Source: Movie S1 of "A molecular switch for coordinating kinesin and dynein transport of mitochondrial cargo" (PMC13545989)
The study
The authors build a synthetic mitochondrial cargo in human hTERT RPE-1 cells. An engineered protein (I3-01) self-assembles into nanocages of about 25 nm and is fused to the cytoplasmic part of Miro1, the mitochondrial receptor for TRAK. TRAK1 or TRAK2, fused to mScarlet, is co-expressed, and the cargo's position in the cell is examined.

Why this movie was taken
It is a basic test of the synthetic cargo assay. Cells expressing TRAK1 (a) or TRAK2 (b) were treated with nocodazole (2.5 µM, 30 min), a drug that disassembles microtubules, and the drug was then washed out. The signal is the fluorescent cargo, probably the sfGFP version; the colours, dark blue to red, appear to be an intensity scale from low to high. The two conditions appear to be shown one after the other, with title cards and text labels. The opening card gives a 10 min timestep; the caption says time is in mm:ss. Scale bar 5 µm.

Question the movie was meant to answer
Does the distribution of the cargo depend on microtubules, with each of the two TRAK proteins?

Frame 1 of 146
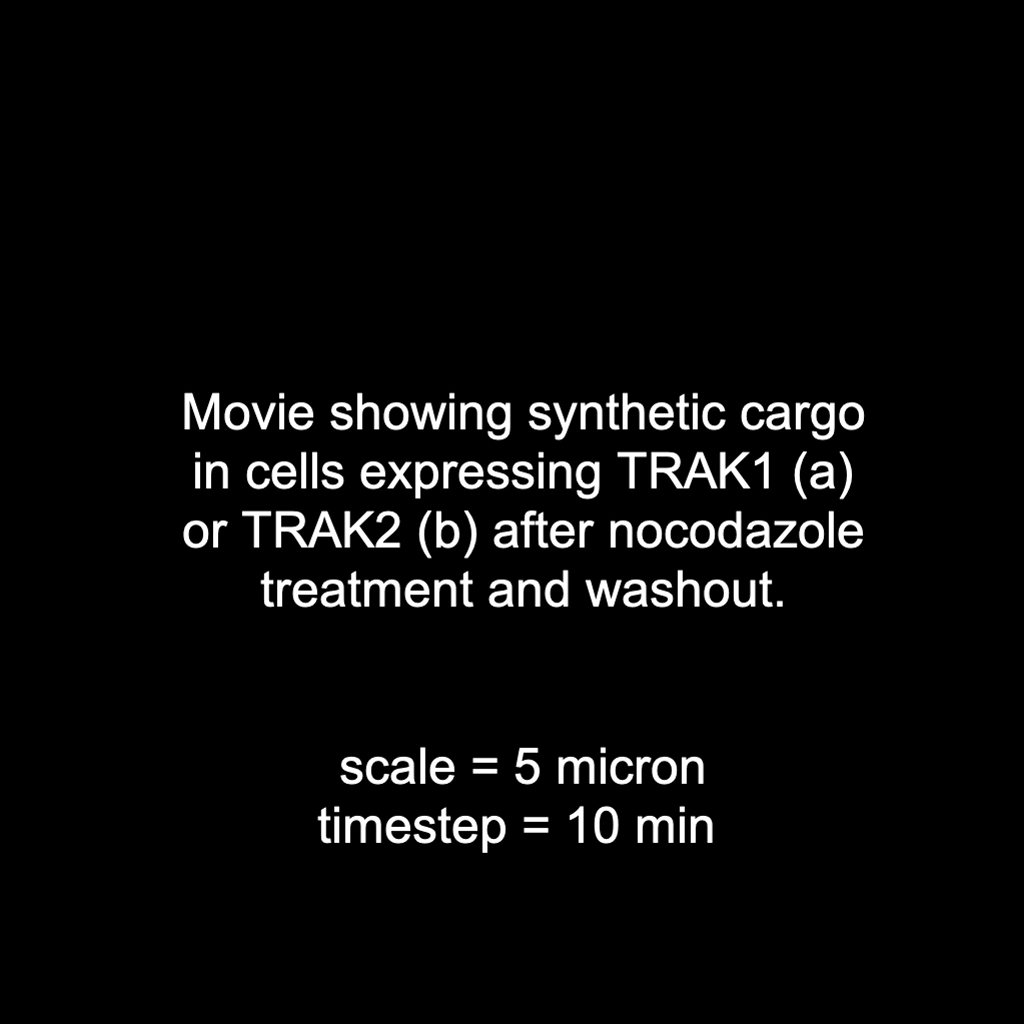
The system is a stripped-down mitochondrion inside an RPE-1 cell: 25 nm I3-01 nanocages display many copies of the cytoplasmic part of Miro1, which should recruit TRAK1 or TRAK2, which in turn recruits motors. In interphase RPE-1 cells, microtubules mostly radiate from near the nucleus, with plus ends toward the periphery. Kinesin-1 would therefore carry a cage outward and dynein-dynactin would carry it inward, so the cargo's steady-state position reads out which motor dominates. Other work shows that TRAK1 can engage both motors, whereas TRAK2 favours dynein in neurons; whether that bias holds here is open. Because the cage has no membrane and none of the mitochondrion's own tethers or fission and fusion, its position should depend more directly on the adaptor.

Nocodazole binds free tubulin and lets microtubules depolymerise; washout usually allows regrowth within minutes. If motors place the cargo, it should lose its bias without tracks and regain it afterward. Simple trapping or aggregation would instead leave it unmoved. The 10 min step can reveal such redistribution but not individual motor runs.

This frame is only the opening card, naming TRAK1 (a) and TRAK2 (b), so no cell is visible and the cargo's starting state is still unknown.

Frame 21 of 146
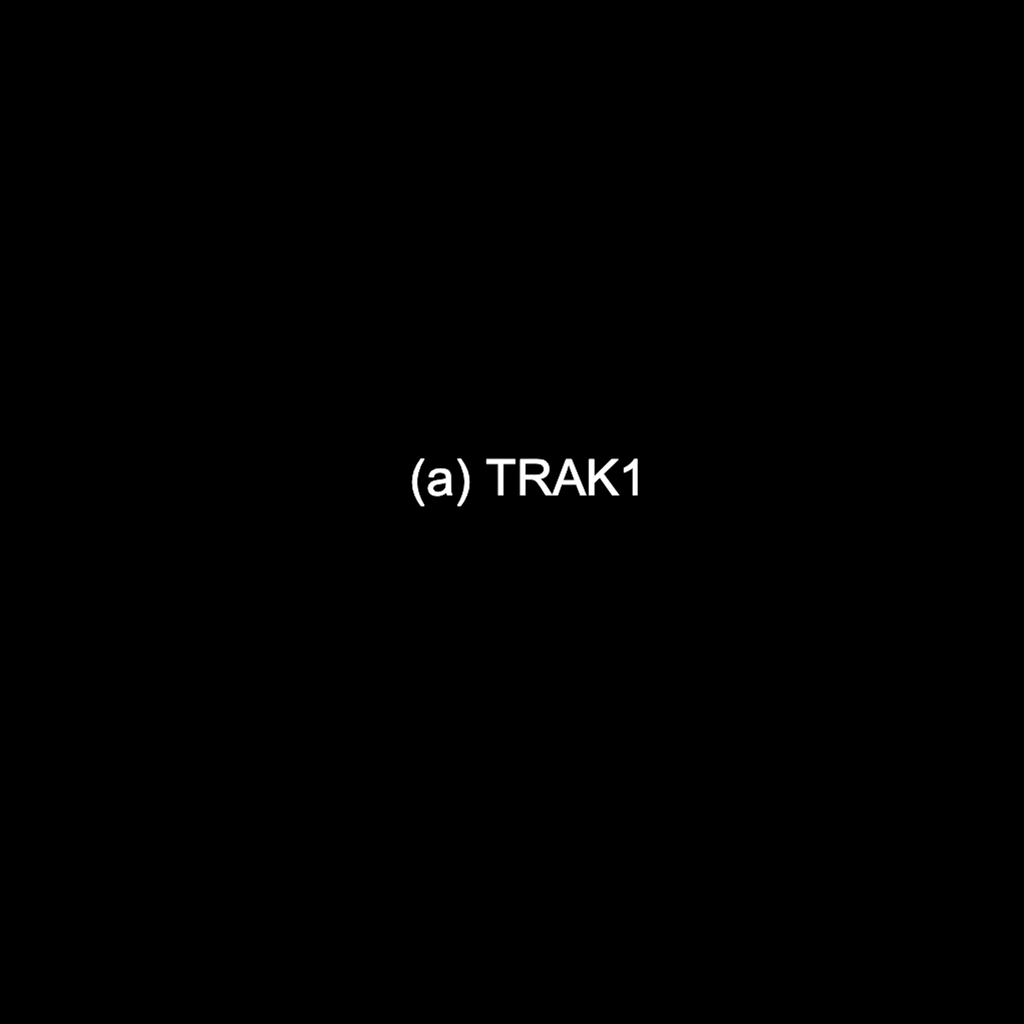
The TRAK1 condition comes first, but this is only its title card: no cell or cargo has appeared, so nothing can yet be said about where TRAK1 places the cages.

TRAK1 makes a demanding first test because, in other work, it binds kinesin-1 and also dynein-dynactin, so either end of the microtubule array is a plausible destination. If kinesin-1 wins, cages should gather at the cell periphery, where most plus ends lie; if dynein wins, they should cluster beside the nucleus, around the centrosome. An even balance could leave them spread through the cytoplasm, and nocodazole would then change little that is visible at this resolution. The informative comparison will therefore be between the cargo's pattern with microtubules intact, if that is shown, its pattern in drug, and whether the same pattern returns after washout.

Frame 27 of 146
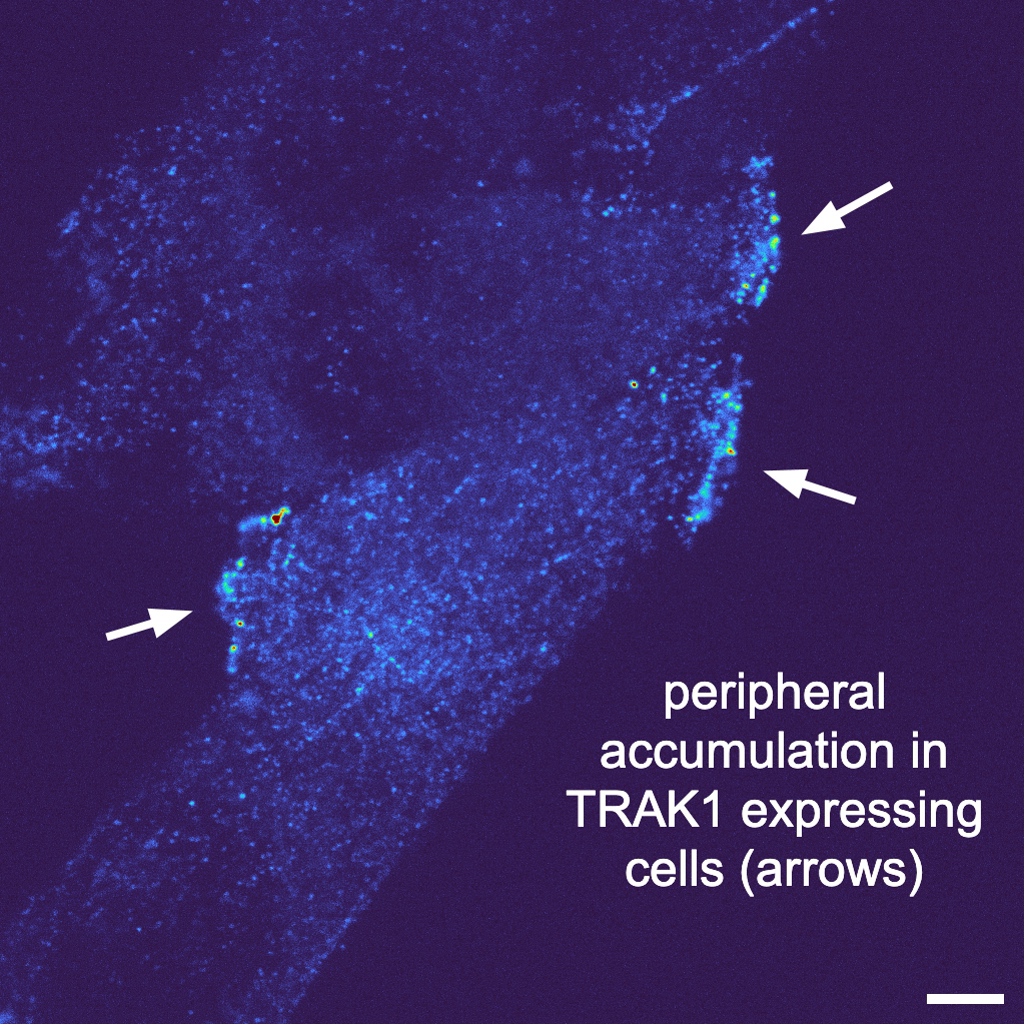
With TRAK1 on board, the cargo is biased outward: cages pile up along discrete stretches of the cell margin (arrows), as expected if kinesin-1 outpaces dynein and delivers them to microtubule plus ends. The bias is partial, because many dimmer puncta still fill the cytoplasm; these may be cages in transit, cages without active motors, or cages whose motors are balanced. In the lower cell they also crowd into a broad interior zone, about 6 µm across and nearly twice as bright as the surrounding cytoplasm. Some dynein-driven gathering near the centrosome could produce this, as could a thicker part of the cell. It is far more diffuse than the marginal bands and no compact cluster sits beside a nucleus, which argues against dynein dominance.

The long, straight side of the lower cell is hardly enriched, so cages are not simply coating the whole membrane. Probably they collect at blunt, protruding margins where microtubule ends converge, with the brightest spots being many cages together. Thicker, ruffled edges or local anchoring could also raise the signal there.

The label gives no time or drug state, so this is presumably the pre-nocodazole pattern, and dependence on microtubules remains untested.

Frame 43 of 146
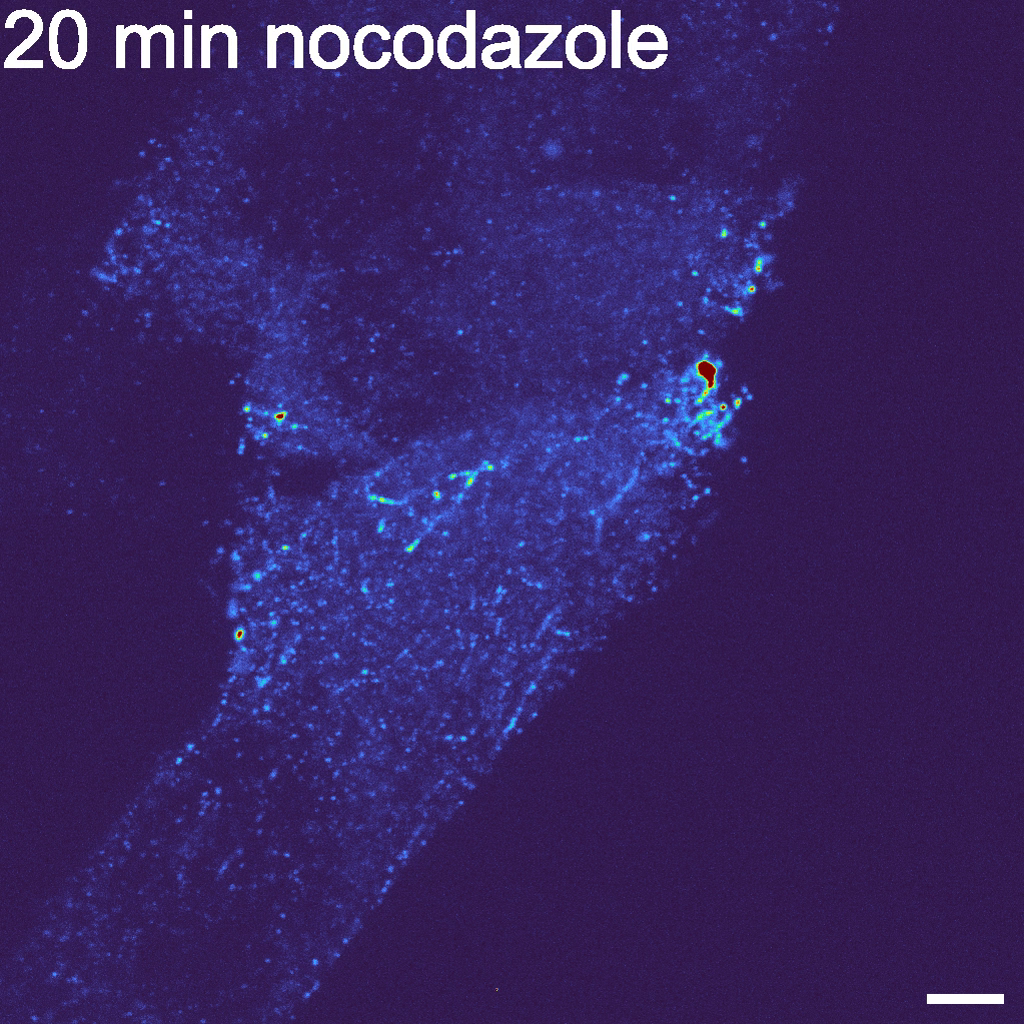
Nocodazole first clumps the TRAK1 cargo at the margins and then erodes it, but not everywhere. The 0 min label confirms that the earlier bands were pre-drug. At 10 min, the lower cell's blunt margin holds over twice as much bright cargo as before, drawn into clumps, and a neighbour's tip gains a clump too; contraction may be sweeping cages together, or kinesin-1 may still be using the remaining tracks. By 20 min, bright cargo has roughly halved at the lower cell's opposite corner and along the upper neighbour's margin, so holding cages there seems to need continued delivery.

Loss is incomplete. The near-continuous band at the blunt margin is gone, but one very bright clump keeps that margin above its pre-drug level. Several edges are reshaped and the neighbour's tip has withdrawn. In other cells nocodazole releases GEF-H1 and activates RhoA [PMC7399486], so some redistribution may reflect shape change rather than lost transport.

The lower cell's interior zone has also dispersed, so it probably depended on microtubules as well. Cages now line up in short, beaded segments a few micrometres long. They probably decorate surviving, drug-resistant microtubules, which rigor kinesin-1 selectively binds in other cells [PMC9998657], though without a tubulin marker, mitochondria or actin bundles remain possible.

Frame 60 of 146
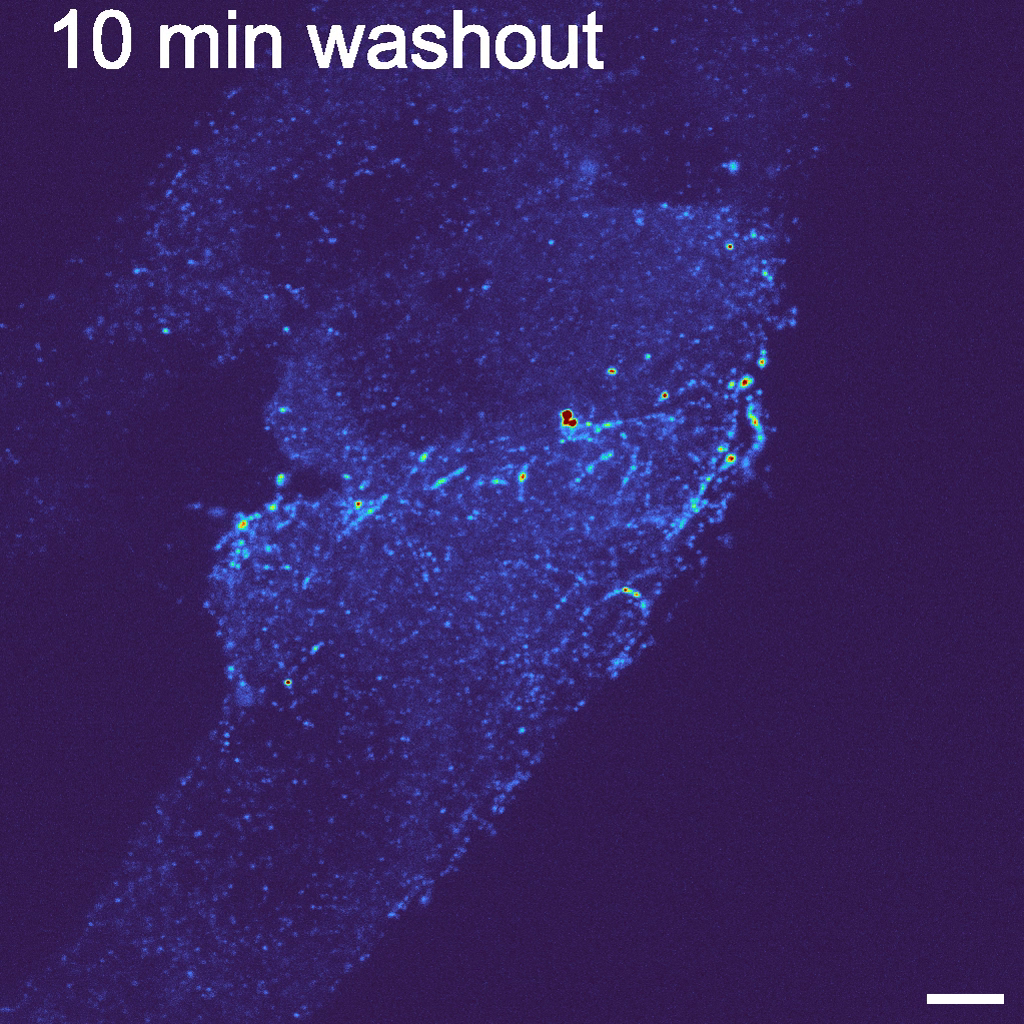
The outward pattern is being rebuilt, but not yet its strength. Ten minutes into washout, TRAK1 cages form a beaded rim along the lower cell's blunt margin and gather again at its opposite corner, as expected if regrowing microtubules give kinesin-1 routes outward. That margin has also re-extended by about 2 µm, so restored cell shape may contribute. The upper neighbour's margin is at its poorest so far, so recovery is not yet general.

Before washout, the drug's effect had deepened: by 30 min, cages decorated more and longer segments, some gently curved, as drug-resistant microtubules often are in other cells [PMC9998657]. Marginal cargo stayed low at the corner and along the upper margin, whereas clumps kept the blunt margin rich. Fewer segments remain now, especially toward the lower cell's opposite side. This fits motor-bearing cages crowding onto the few surviving microtubules, then spreading as tracks return.

The bright clump at the margin is gone, and a similar one lies about 10 µm inward, at the end of a cargo line. If it is the same clump, TRAK1's dynein link could have pulled it in, but ten-minute sampling cannot establish identity or motor.

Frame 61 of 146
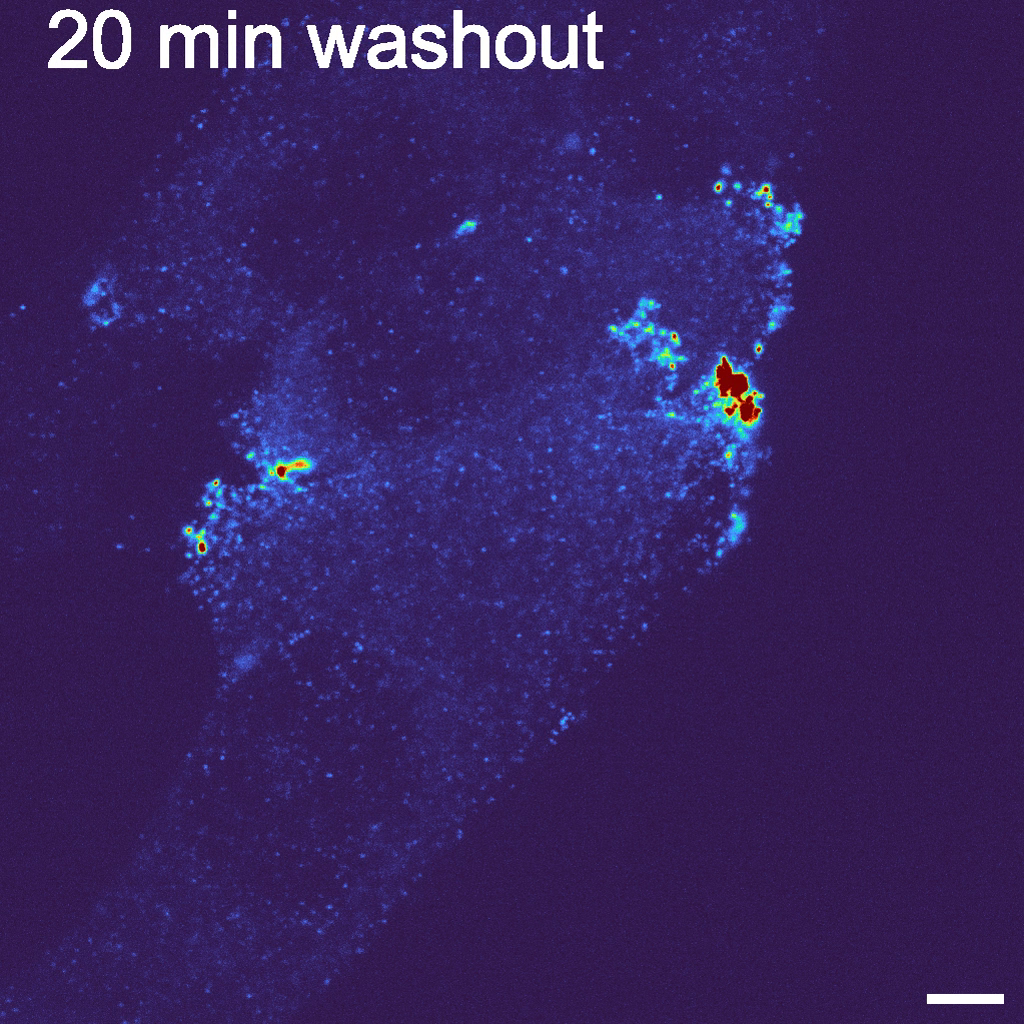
Outward transport now dominates, more strongly than before the drug. By 20 min of washout, TRAK1 cages have left the interior and packed into clusters at the lower cell's blunt margin and opposite corner, while the beaded segments have vanished. The blunt margin holds roughly five times its pre-drug bright cargo, and the dense interior zone seen before the drug has not returned. Summed signal across the field barely changes from 10 min, which suggests existing cages were moved rather than new ones made, although focus could contribute to the interior dimming. This supports cages having crowded onto a few surviving microtubules, then run to plus ends once the array regrew. A freshly regrown radial array, with plus ends outward, could explain the overshoot.

The large clump at the margin lies about 10 µm outward from where the interior clump was. If that clump moved there, kinesin-1 could have covered the distance within minutes, so any earlier inward pull was temporary.

The pattern is patchier than the pre-drug bands. Regrown plus ends probably converge on fewer sites, or the cages, each carrying many TRAK-binding sites, stick together. A looser cluster several micrometres inside the margin may mark microtubule ends that stop short, or an overlapping cell edge. The clump beside the corner sits in a notch where the neighbouring cell meets the lower one, so it may belong to either.

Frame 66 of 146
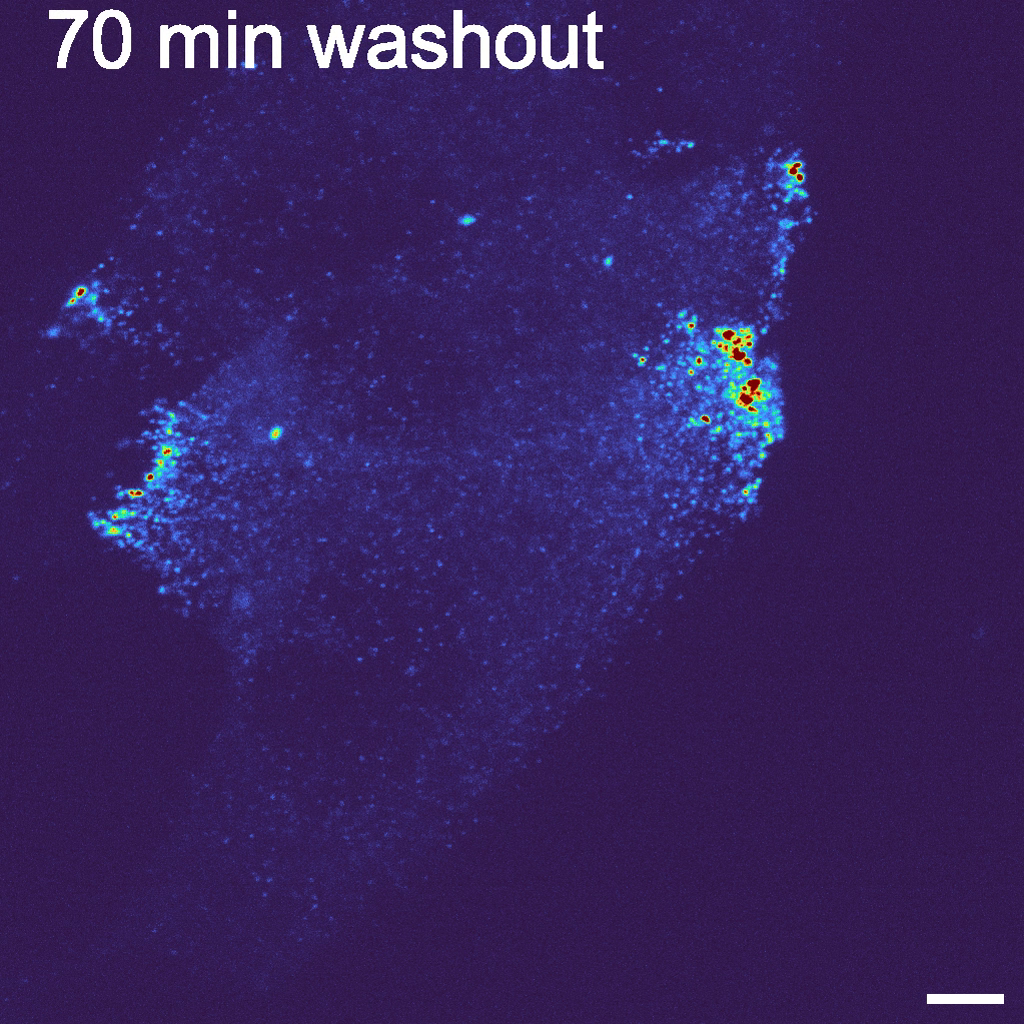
With transport restored, TRAK1 keeps its cargo at protruding ends and renews that bias as the edges move. The lower cell's opposite corner advances about 5–6 µm between 20 and 70 min of washout, and a band of cages advances with it. An adjoining lobe, probably the neighbouring cell's, since it grows from the side of the notch that was separate in drug, advances beside it with its own cages, so two cargo groups flank the notch until they merge by 70 min. Regrowing microtubules probably extend into each protrusion, giving kinesin-1 a route to its front. Cytoplasm flowing into a protrusion could also carry cages, but would not alone explain their concentration near the edge.

One compact clump from the old notch stays behind, nearly 10 µm from the front by now, so it is probably stuck or lacks effective motors. By contrast, the saturated mass at the blunt margin, richest at about 40 min, loosened into smaller clusters within a broad field of puncta, which weakens my idea that cages stick together permanently. Some may be detaching, or dynein may be pulling some back, so the outward bias is probably a dynamic balance. The tip of another neighbouring cell also gathered cages, while the long straight side stayed poor in them.

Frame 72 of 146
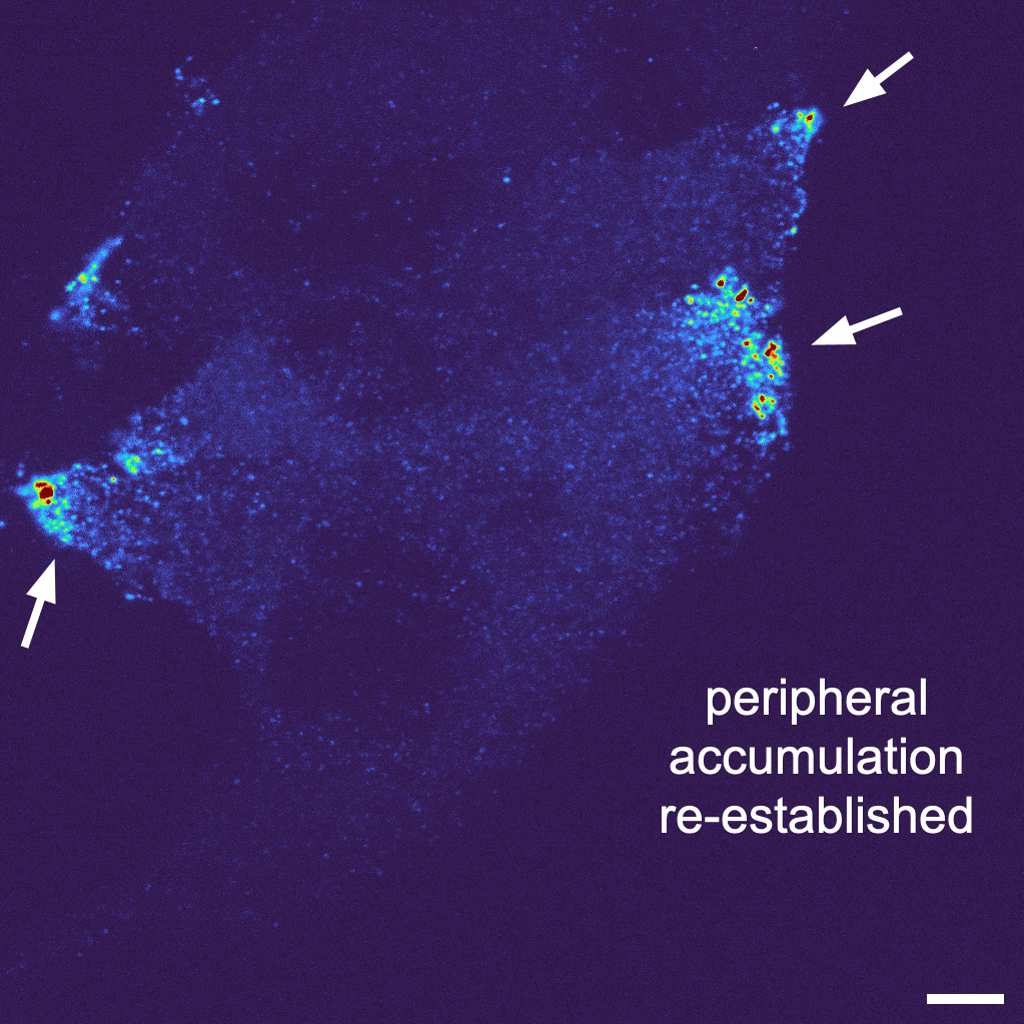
TRAK1 cargo holds a sustained outward bias, two hours after washout and roughly 100 min after the bias first returned. The annotated image repeats the 120 min view. Return after washout supports microtubule-dependent placement, with kinesin-1 probably dominant, though neither microtubules nor motors are labelled here. No strong cluster has formed beside a nucleus.

The cargo keeps remodelling within that bias. At the lower cell's opposite corner, the band parts again by 80 min into the two groups seen earlier, the upper one probably in the neighbouring cell. The lower group then advanced about 5 µm with the extending tip and brightened strongly from 100 min, while the other lagged and stayed dimmer. Regrown microtubules probably converge on the leading protrusion and feed cages there, although a thicker tip could add signal. The blunt margin meanwhile lost over half of the bright cargo it held at 70 min, as clusters regrouped and some shifted toward the upper neighbour's margin, which gained. It still holds about twice its pre-drug cargo. The early overshoot is therefore relaxing while the bias persists.

The clump I called stuck faded and was gone by 120 min, so it either dispersed, moved or left focus; it was not permanently trapped in view.

